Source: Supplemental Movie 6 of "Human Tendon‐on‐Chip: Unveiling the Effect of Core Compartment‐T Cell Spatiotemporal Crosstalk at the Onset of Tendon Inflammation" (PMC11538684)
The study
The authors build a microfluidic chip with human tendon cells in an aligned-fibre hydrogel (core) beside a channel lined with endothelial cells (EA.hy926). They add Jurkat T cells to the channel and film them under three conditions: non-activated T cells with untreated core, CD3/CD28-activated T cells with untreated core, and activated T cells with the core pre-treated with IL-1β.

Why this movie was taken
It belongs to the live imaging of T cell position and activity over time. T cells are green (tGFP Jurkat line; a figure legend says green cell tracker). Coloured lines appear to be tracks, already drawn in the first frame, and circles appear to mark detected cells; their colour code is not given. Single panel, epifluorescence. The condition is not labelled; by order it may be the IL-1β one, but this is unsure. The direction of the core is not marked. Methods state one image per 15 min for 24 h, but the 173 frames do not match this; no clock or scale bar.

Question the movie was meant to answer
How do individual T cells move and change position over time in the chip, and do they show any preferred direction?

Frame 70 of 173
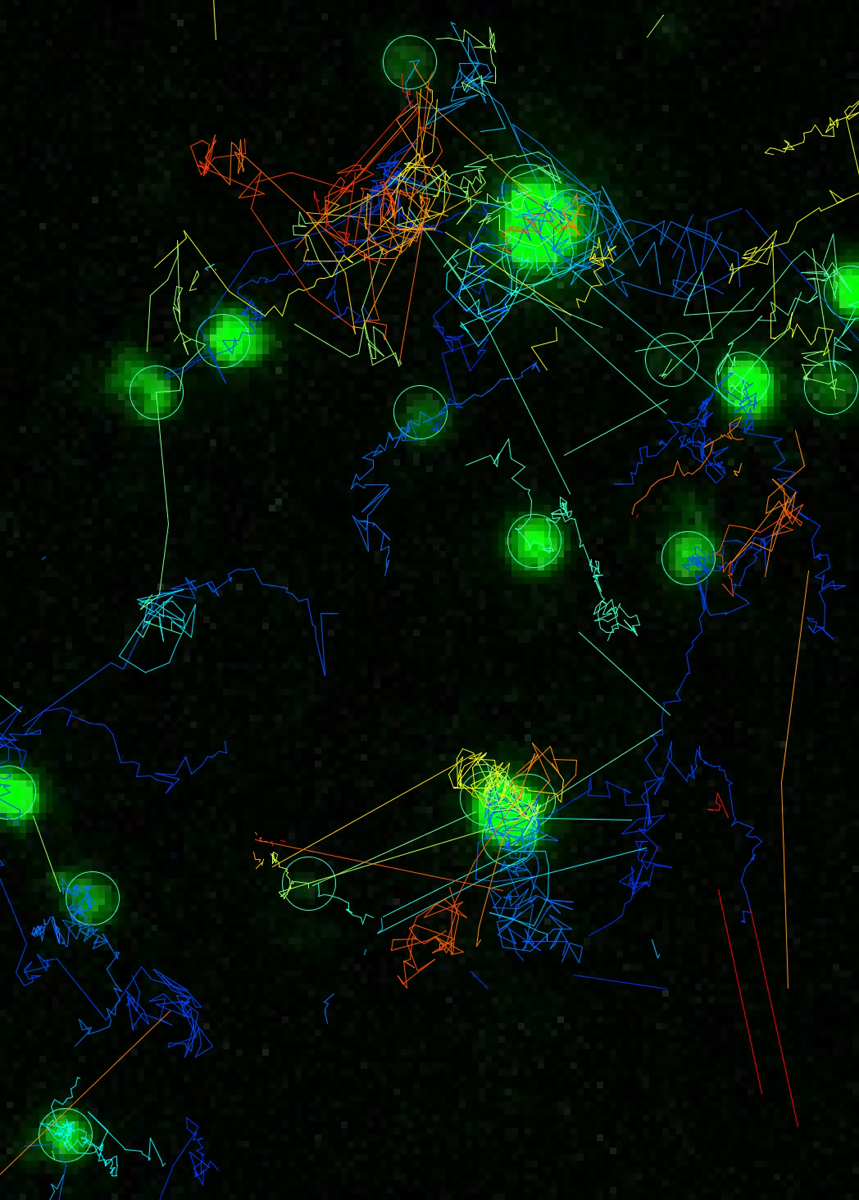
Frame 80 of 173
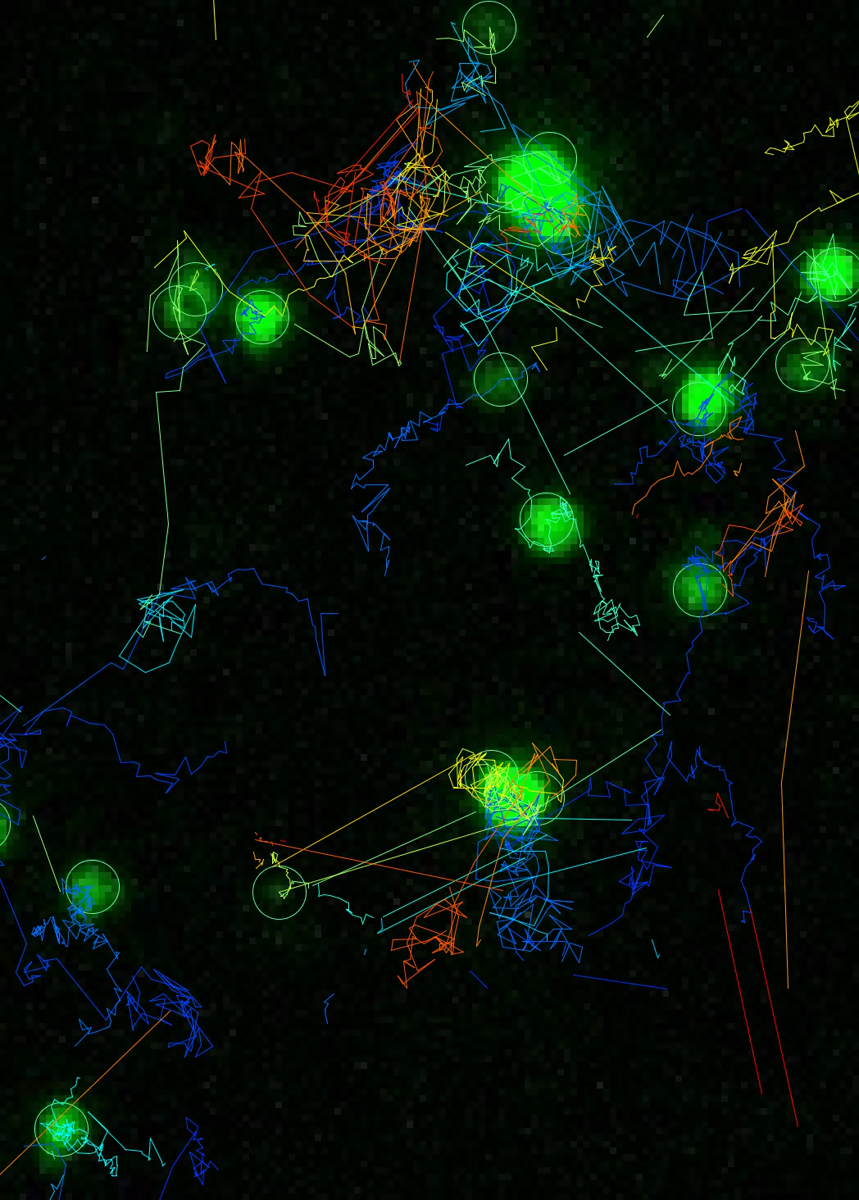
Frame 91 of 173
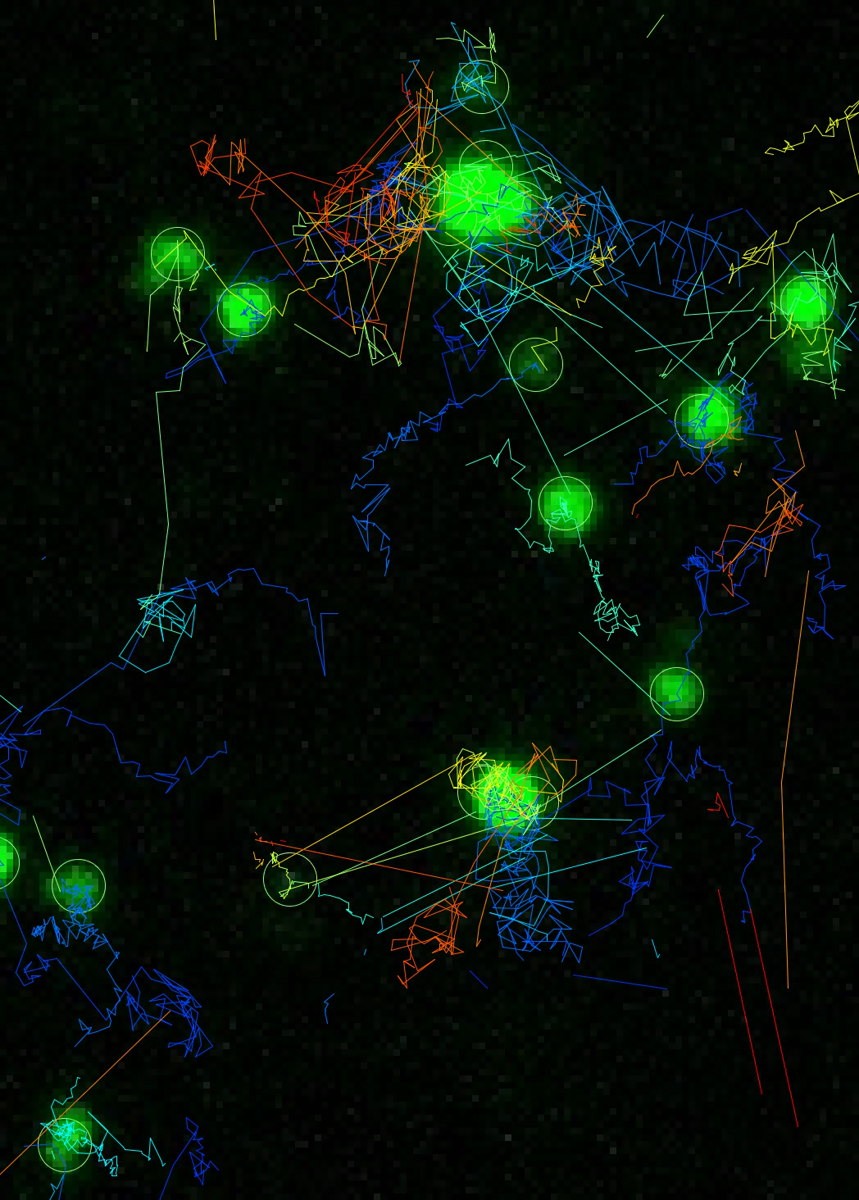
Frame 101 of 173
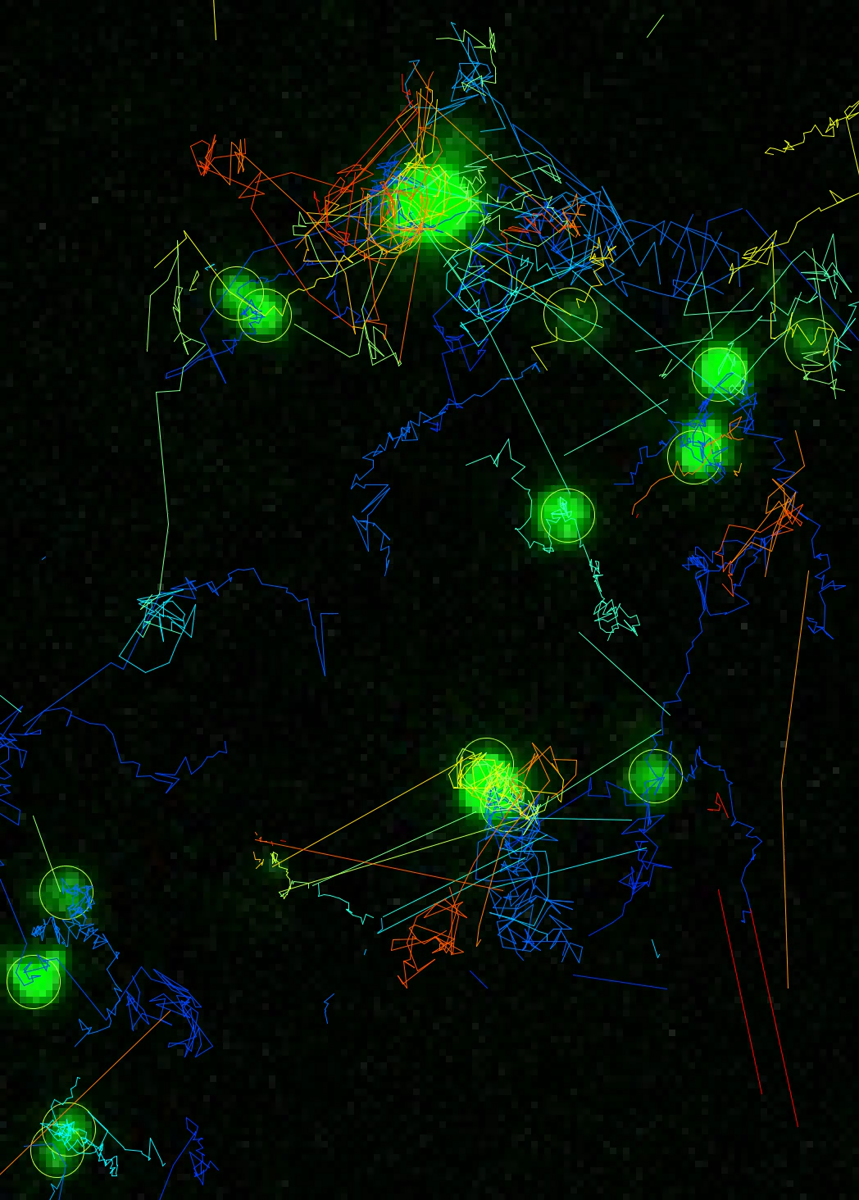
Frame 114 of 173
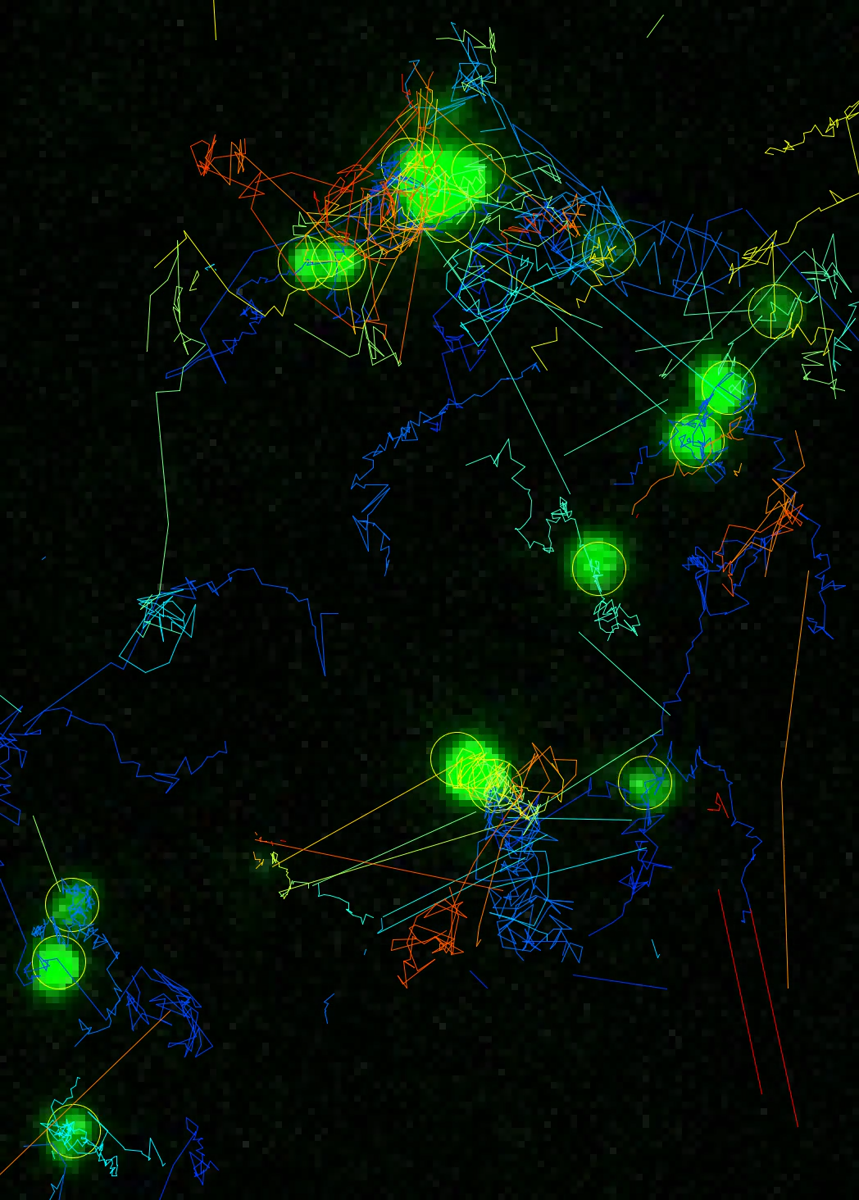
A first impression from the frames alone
Two T cells become two-lobed at about the moment a touching partner abruptly leaves. Frames: the ring-shaped cell stays within about one to two diameters of the upper-left cell from 69 to 94. It is gone by 99, when the upper-left cell is already two-lobed. The right-hand bright cell touches another bright cell at 109-114. That partner is well away by 118, and the right-hand cell then carries a second lobe that stays to the end. My notes found no added signal in either case. Known: cells rounding for mitosis usually remodel their adhesions. Inference: entry into division could release the neighbour. Alternatively, forceful detachment could pull out a lobe, or leave partner membrane behind. Two cases are few, and the lowest left cell became two-lobed with no visible partner, so chance is possible.

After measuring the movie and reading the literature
T-cell doublets and departing neighbours: link unsupported
Two fluorescent T cells become two-lobed near the time a neighbour moves away, but one had already lost contact and began lobing before its neighbour left, and the other gained only a small side lobe at separation, so the film does not show that lobing and parting are linked.

The first reader saw two T cells become two-lobed about when a touching partner left, and proposed that division frees the neighbour or that tearing away shapes the cell. Neither cause can be tested here: there is no DNA or membrane label and only two events. I rebuilt the camera pixels, masked the drawn tracks and fitted one- and two-blob models.

Both cells do become two-lobed, but only one of two matches the described timing. In the upper-left cell the second lobe grows from 6% of the signal at frame 94 to 46-49% by about 106-110 with little change in total, and the pair then stays together to the end. Division with attached daughters is the likeliest reading, but inferred; the cell also looked irregular in some earlier frames, so a turning doublet remains possible. Contact had ended at frame 89, lobing began at 95, and the partner left at 97-99. The partner had come and gone before, so a random onset would lie within four frames of some break or departure about half the time.

The right-hand cell is the stronger evidence for a link. It touches its partner at 109-115, and a small lobe appears at about 115-117. Pasting a partner beside the later lobed cell shows the lobe would have been detected during contact in 8 of 8 tests. Chance alone would place onset this close only 3-6% of the time. Yet the lobe holds only 15-20% of the signal and never becomes half, signal dips at separation, and the lobe sits about 100 degrees from the contact. This is not a clear division and transferred material is unlikely; a tilted doublet, protrusion or small attached body remain open.

Counter-examples are few and were sampled, not counted. The lowest-left cell is an equal doublet with no bright partner. The upper-left doublet touches and leaves the large cluster with no lasting change. In Movie 4 a cell touches a doublet and leaves without lasting lobing. In Movie 5 two separate cells meet and stay paired, and another lobed cell later looks round. Movie 3 is too low in magnification.

The paper's text, Figures 4 and 5 and supplement legends do not address division or contact breakage. Myeloma cells are known to keep daughters paired and to lose stromal contact through division (PMC11057410). I judge coincidence about 75% likely, leaving one small, separation-timed lobe in one cell as a weak open question.

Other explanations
1) Division entry releases the neighbour: about 7%. For: departure at 97-99 falls during upper-left lobing; mitotic cells remodel adhesion (established knowledge). Against: contact already lost by 90; right cell never makes equal halves; no label.
2) Detachment pulls out a lobe or leaves partner membrane: about 12%, right cell only (1 of 2). For: onset 115-117; partner elongated at 116-118. Against: signal falls at separation (15.0k to 13.6k); lobe at about +35 deg whereas the partner lay at about -65 deg (rotation could explain this); the lobe persists over 55 frames.
3) Doublet turning into view, or focus: about 20% for upper-left, about 35% for right. For: upper-left cell also looks irregular or elongated in some earlier frames (34, 45, 49, 55, 58-59), so it was not always round; in Movie 5 the bottom cell is lobed at 56-98 and round by 108. Against: fitted share stayed 0.03-0.08 in most frames 77-94.
4) A third cell joining: below 5%. Totals do not rise at onset. Joining does make doublets elsewhere: in Movie 5 two separate cells meet at about frame 5 and stay paired.
5) Overlay artefact: below 3%; lobes remain after masking.

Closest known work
PMC11057410 (opened, passages) is nearest: INA-6 myeloma cells on stromal cells; daughters stay attached long after cytokinesis, and division yields a daughter detached from the stromal cell. Same: blood-lineage cells, persistent daughter doublets, division tied to loss of contact. Differs: the daughter leaves stroma; here a bystander T cell leaves. Left as new: at most one separation-timed small lobe (1 cell).
PMC8100528 (opened, passages): activated T cells on IL-1beta-treated neural cells; motility and contacts, nothing found on division releasing neighbours.
Abstract openings only: PMC7423972 (mitotic rounding); PMC3338457 and PMC8231098 (T cell transfer, trogocytosis).

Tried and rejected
Automated lobing and break scan over three movies: many detections were bright clusters or merges, and Movie 4 was built at a wrong pixel pitch (5.12), so no enrichment rate is claimed; Movie 4 was rebuilt at 6.588 and inspected. My earlier use of the early Movie 4 doublet as a doublet forming without a partner is withdrawn: two circles already mark it at frame 1. My earlier phrase that the upper-left cell was compact throughout 58-94 is withdrawn. Negative injection control failed. No repeated or spliced frames. Six searches found no report of a dividing T cell releasing a touching T cell.

